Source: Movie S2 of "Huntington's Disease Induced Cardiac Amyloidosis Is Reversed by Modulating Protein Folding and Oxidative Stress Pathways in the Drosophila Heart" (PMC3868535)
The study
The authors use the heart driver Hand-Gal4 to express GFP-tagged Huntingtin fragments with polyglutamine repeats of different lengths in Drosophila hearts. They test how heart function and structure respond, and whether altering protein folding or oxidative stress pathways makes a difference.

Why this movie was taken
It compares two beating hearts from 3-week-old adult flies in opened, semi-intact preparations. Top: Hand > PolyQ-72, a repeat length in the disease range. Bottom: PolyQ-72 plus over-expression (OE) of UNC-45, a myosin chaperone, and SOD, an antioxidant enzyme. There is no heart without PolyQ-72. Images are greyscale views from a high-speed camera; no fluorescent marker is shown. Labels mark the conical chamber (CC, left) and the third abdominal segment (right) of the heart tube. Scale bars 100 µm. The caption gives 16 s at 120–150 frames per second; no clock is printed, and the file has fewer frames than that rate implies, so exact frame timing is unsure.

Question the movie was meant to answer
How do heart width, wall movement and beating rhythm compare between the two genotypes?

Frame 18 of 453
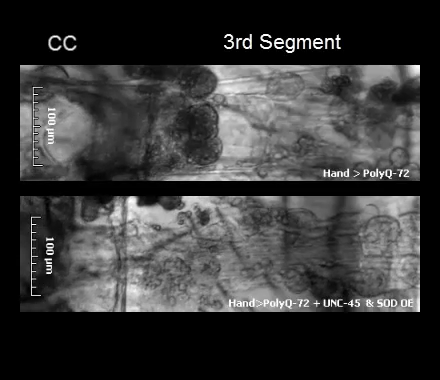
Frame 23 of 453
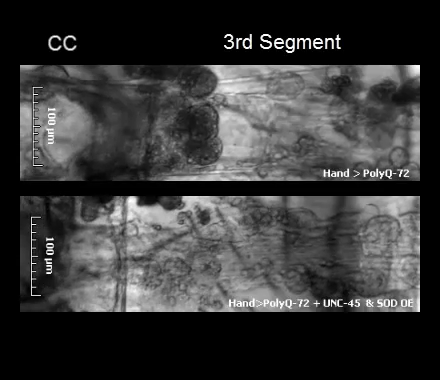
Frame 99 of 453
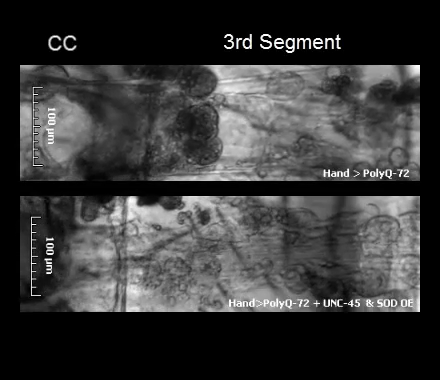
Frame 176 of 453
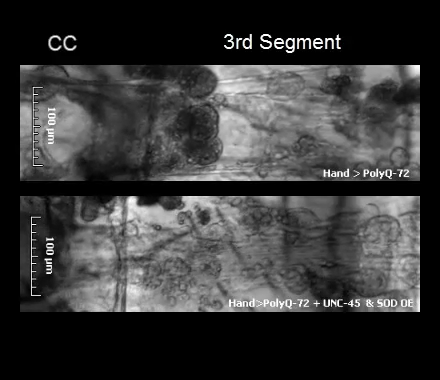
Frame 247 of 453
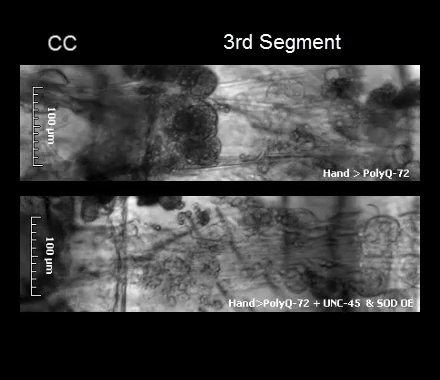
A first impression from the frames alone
The two ends of one PolyQ-72 heart beat as separate oscillators: 29 regular chamber beats against 7 irregular third-segment contractions. Frames: the chamber contracts about every 15.4 frames, while the third segment contracts only near frames 36, 101, 219, 244, 281, 397 and 447. These starts are scattered through the chamber cycle: mid-cycle at 36 and 101, just after a chamber beat at 219 and 281, just before one at 244 and 397. The next chamber beat comes on time each time. Established: adult fly cardiomyocytes are coupled, and the heart can be paced from either end. Inference: a lasting block with two pacemakers, as in AV dissociation, fits better than a general arrhythmia. The background asks about 'rhythm' as though a heart had only one, but the rhythm here depends on the region, so single-site scoring would call this heart either regular or severely arrhythmic.

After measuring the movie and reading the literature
Two ends of a diseased fly heart uncouple
In one fly heart carrying a disease-length Huntingtin fragment, the front chamber beats steadily 29 times while the next stretch of tube contracts only seven times at unrelated moments; a second such heart also beats out of step but its two ends still influence each other, and three other hearts beat as one.

No recording of voltage or calcium exists for these hearts, so what follows is about movement; electrical block is an inference.

A fly heart is one muscular tube, and a beat normally runs along it. In the PolyQ-72 heart of Movie S2 it does not. The conical chamber beat 29 times, every 15.4 frames, with 3.4% variation, while the third segment contracted seven times at intervals of 26 to 118 frames. The first reader's counts and frames are right. Both walls close in these contractions, no frames are near-duplicates, and each end tugs the other.

The two rhythms show no detectable link in this heart. Delays from the last chamber beat span 2.6 to 13.6 frames without a preferred phase (p = 0.93), and a third-segment contraction changes the chamber interval by only 0.2 frames (p = 0.24). Seven events give low power. None fell within two frames of a chamber beat, against 1.8 expected (p = 0.054), so weak interaction is not excluded.

Three comparison hearts are coupled: PolyQ-25 34/34, PolyQ-46 26/26, UNC-45 + SOD rescue 23/23. PolyQ-46 is the useful contrast, irregular yet coupled.

The second PolyQ-72 heart, in Movie S1, also loses 1:1 beating, but it counts against full independence. Chamber intervals containing a third-segment beat average 31.8 frames, against 18.5 without, more than chance predicts, and no chamber beat starts within 6.5 frames after a third-segment beat, against 5.9 expected. That fits a partial or one-way block, or weak chamber beats missed during third-segment contractions. This test was chosen after seeing the data, and the coincidence counts in this heart vary with threshold and zone. So independence stands for one of two PolyQ-72 hearts, and loss of 1:1 beating for two of two.

The best explanation is failed spread of excitation from chamber to third segment. Contraction failure in an excited segment would not explain contractions at arbitrary phases. Dissection damage cannot be excluded with five hearts. 'Two oscillators' goes too far, since only the chamber is rhythmic.

The source paper reports arrhythmia, asystole and non-contractile regions, with single-position M-modes. I found no mention of asynchrony or block in the passages read. The phenomenon is known: an eLife paper with the same driver and assay describes anterior and posterior segments beating at different rates in a myotonic dystrophy model. What is left is a Huntingtin example in two illustrative hearts. In the S2 heart the rhythm depends on where it is scored; whether that affected the published index is unknown. Two-site scoring of the original recordings would settle how common this is.

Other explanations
1. Excitation-contraction failure: the third segment is excited by the chamber but does not contract (12%). For: Figure 3 shows myofibril loss in PolyQ-72, and a small third-segment movement accompanies chamber beats. Against: that movement is small and may be passive pull; contractions come at any chamber phase, needing a separate trigger.
2. Partial or one-way block with interaction. For S2 8%: 7 events have low power, and 0 of 7 within 2 frames (p = 0.054) hints at avoidance. For the S1 PolyQ-72 heart it is the better reading. Coupled hearts hold matched-delay SDs of 0.06-0.33 frames.
3. Dissection damage rather than genotype: a possible cause of block that five hearts cannot exclude. Against: 2 of 2 PolyQ-72 hearts lose 1:1 beating and 0 of 3 others do. For: the movies were probably chosen as illustrations.
4. Non-cardiac muscle (under 3%). Against: both heart walls close together over several hundred micrometres.
5. Composited panel (under 1%). Against: each end moves the other.

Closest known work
PMC6908436 (eLife 2019; opened): nearest. 'Asynchronous heartbeat (anterior and posterior heart segments beating at different rates)', attributed to partial conduction block, in about 58% of Hand>MblRNAi and 28% of Hand>Bru-3 flies, with two-site M-modes (A3, A4), a movie and calcium imaging. Same: Hand-Gal4, semi-intact high-speed assay, regional difference in rate. Differs: a myotonic dystrophy model; no phase or reset test in the passages read. It reports that 960 CTG repeats did not cause asynchrony. Left as new: the Huntingtin polyglutamine setting and the phase and reset measurements, in two hearts.
Birse 2010 (high-fat diet): cited there for partial block; not opened (the id I tried was not in the open collection).
PMC5459509 (hERG/seizure, 2017; opened): abnormal contractions localised to segment 4 in old hearts; no dissociation found in the passages read.
PMC10562706 (2023; opened): cites the Huntingtin heart work only as cardiac dysfunction.
PMC4728315 (CUG repeats): abstract only.

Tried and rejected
- Phase-locking in S2: none, but 7 events have low power.
- Chamber reset in S2: not found.
- Full independence in the S1 PolyQ-72 heart: rejected; third-segment beats go with longer chamber intervals. At the loosest threshold coincidence within 2 frames was above chance (9 of 30, 4.8 expected, p = 0.03); with another zone pair it was below chance within 5 frames (5 of 25, 9.1 expected, p = 0.02). Its result depends on threshold and zone.
- Splice, repeats, drift: not found.
- A wave entering from the right edge: not seen; the left of the third segment starts first. The rescue and S1 PolyQ-72 hearts also start earliest mid-field, so no abnormal pacemaker site is claimed.
- 'Two oscillators': rejected, as the third segment is not rhythmic.
- The first detector missed the seventh contraction, cut by the movie's end; corrected in a check.

